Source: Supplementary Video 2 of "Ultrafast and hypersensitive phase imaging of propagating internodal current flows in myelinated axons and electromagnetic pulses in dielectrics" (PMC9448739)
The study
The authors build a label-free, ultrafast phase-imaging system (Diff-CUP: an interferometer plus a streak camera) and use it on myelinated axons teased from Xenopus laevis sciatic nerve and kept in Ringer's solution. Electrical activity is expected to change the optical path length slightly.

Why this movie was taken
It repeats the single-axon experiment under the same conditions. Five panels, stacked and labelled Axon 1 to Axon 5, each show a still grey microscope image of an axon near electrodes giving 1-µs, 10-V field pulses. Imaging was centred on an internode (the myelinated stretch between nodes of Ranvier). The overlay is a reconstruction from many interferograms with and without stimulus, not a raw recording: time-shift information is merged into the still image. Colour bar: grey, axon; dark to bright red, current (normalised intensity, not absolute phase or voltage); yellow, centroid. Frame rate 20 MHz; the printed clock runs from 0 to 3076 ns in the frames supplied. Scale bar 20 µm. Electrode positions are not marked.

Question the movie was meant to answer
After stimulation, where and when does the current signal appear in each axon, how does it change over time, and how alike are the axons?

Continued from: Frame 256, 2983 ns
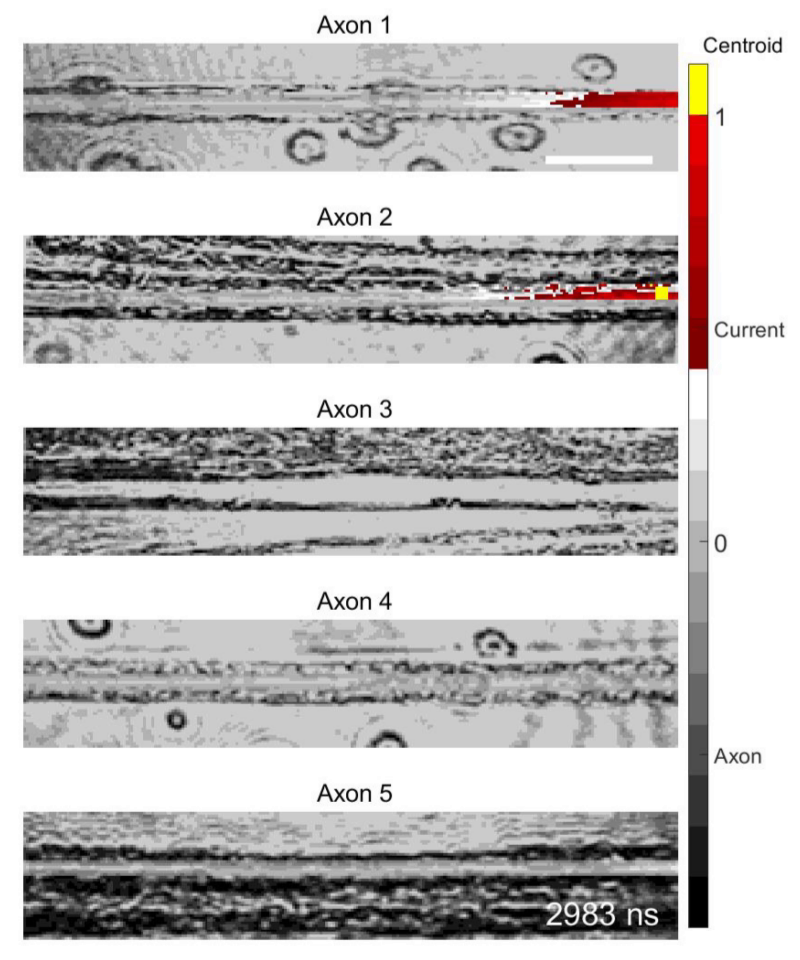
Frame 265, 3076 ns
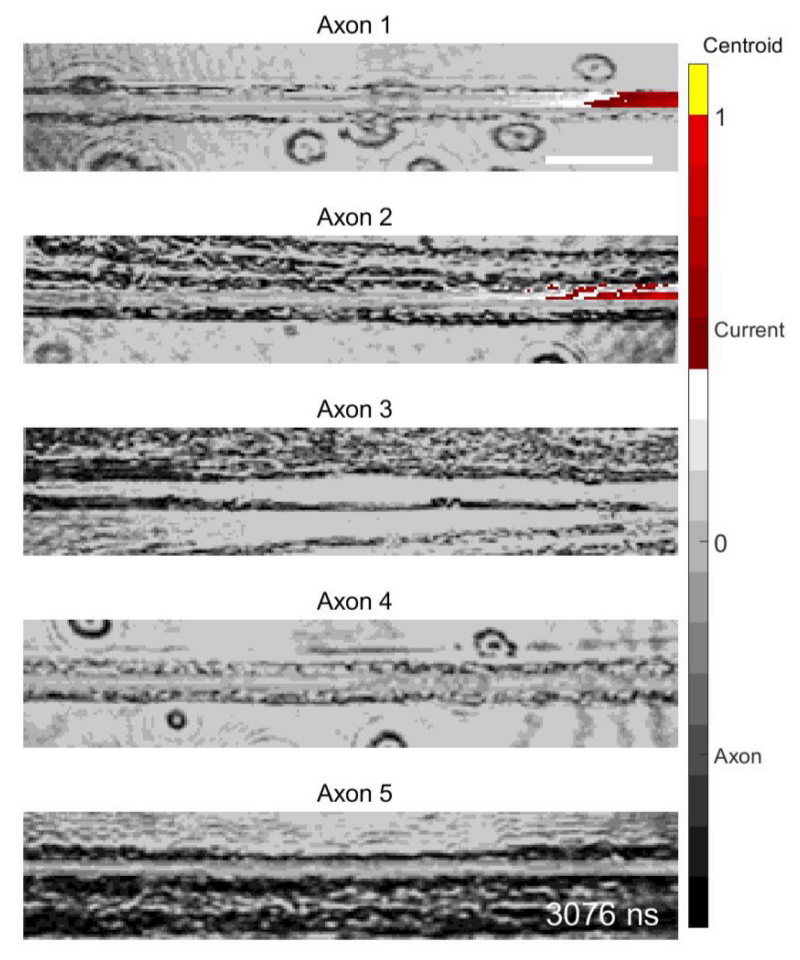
Axon 2's internode passes on the last visible crest, so all five now have the current peak behind them in the imaged stretch. Its centroid covers the final 3 µm, pins at the far end by 3029 ns and is gone by late in the 3076 ns step. Current still fills about the last 25–28 µm of Axon 2 and 18 µm of Axon 1, with tails retreating about 4–7 µm. Their axolemma and myelin are probably still discharging in sequence, and neither has cleared yet. Axons 3 and 4 are back at their resting level, and Axon 5 keeps only a trace of lightening near its far end.

Across the roughly 124 µm in view, the crest has moved at a constant speed in each fibre: about 59 m/s in Axon 2, 65 in 1, 85 in 5, 130 in 3 and 230 in 4. The fibres thus share a waveform that stays in the current band for about 1 µs, an entry end and an onset, but differ nearly fourfold in speed. Passive internodal relay of the pulse remains possible, but travel this uniform would also follow if time-shift reconstruction imposed one shape at one speed.

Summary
Each internode is a length of axon wrapped in Schwann-cell myelin. Axoplasm conducts current along it, while myelin limits leakage and capacitance. All five fibres show no current at 0 ns, lighten faintly at the same end within the first 0.2 µs and carry current by 493 ns. Their crests enter almost together at 916–963 ns, then travel at constant, fibre-specific speeds; the rising phase ahead of them already moves at about that pace. By 1573 ns each segment is discharging in the order it charged. Axons 1, 2 and 5 then hold entire pulses about 60–80 µm long, lasting roughly 1 µs locally within the current band. Current leaves Axon 4 by 1996 ns, Axon 3 by 2372 ns and Axon 5 by 2842 ns. Axons 1 and 2 are still discharging at 3076 ns, but clear by about 3.4 and 3.5 µs, and all five cores are back at resting grey by the end of the file at 4204 ns. Nodal sodium channels usually gate over tens to hundreds of microseconds, so this is probably internodal spread of the applied pulse, not a full action potential. The time-shift reconstruction could have imposed much of the regular waveform.

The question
The movie answers the question clearly for the reconstructed signal, but only partly for the underlying physiology. Current appears inside the chosen axon at one shared end (first points 399–493 ns), peaks there at 916–963 ns, travels along the core and clears in the same order. The axons share onset, direction and a nearly identical, symmetric waveform, about 0.7–0.8 µs wide at half height and 1.6–1.7 µs at its base, with no visible spreading. They differ in speed: about 59 m/s in Axon 2, 65 in 1, 85 in 5, 130 in 3 and 230 in 4. Normalised intensity, unmarked electrodes and merged time shifts leave voltage, attenuation, stimulus delay and mechanism unresolved.

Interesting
1. Axons 1 and 4 look similarly wide (about 5–6 µm), yet their speeds differ more than threefold. Myelin thickness, axoplasmic resistance or electrode geometry may matter more than visible calibre. I am confident of the difference in the map, less so of a biological cause. Test: repeat each axon with electrodes moved or reversed, then measure its g-ratio by electron microscopy.

2. The pulse keeps its width, symmetry and speed over roughly 120 µm; the crest never strays more than a fraction of a micrometre from uniform motion. A passive cable should usually broaden it, and in cortical axons the wave recorded and modelled in the internodal axolemma is attenuated and lags the nodal potential (PMC6978798). In the paper's companion movie the simulated current slows more than twofold and its tail lengthens, while the experimental signal again holds one speed. Reconstruction probably fixes the shape, though myelin limiting distortion is not excluded. Test: vary pulse duration, analyse unmerged interferograms and compare demyelinated or killed axons.

3. In all five axons, current fills the same straight strip about 3 µm wide. It covers one side of the core in Axons 1–4 and the whole pale core in Axon 5. The optical change could follow an off-centre axon or one axolemma–myelin border, but a strip identical in width and placement across five different fibres makes an analysis mask much more likely. Test: shift or rotate the fibre and reconstruct its full width.

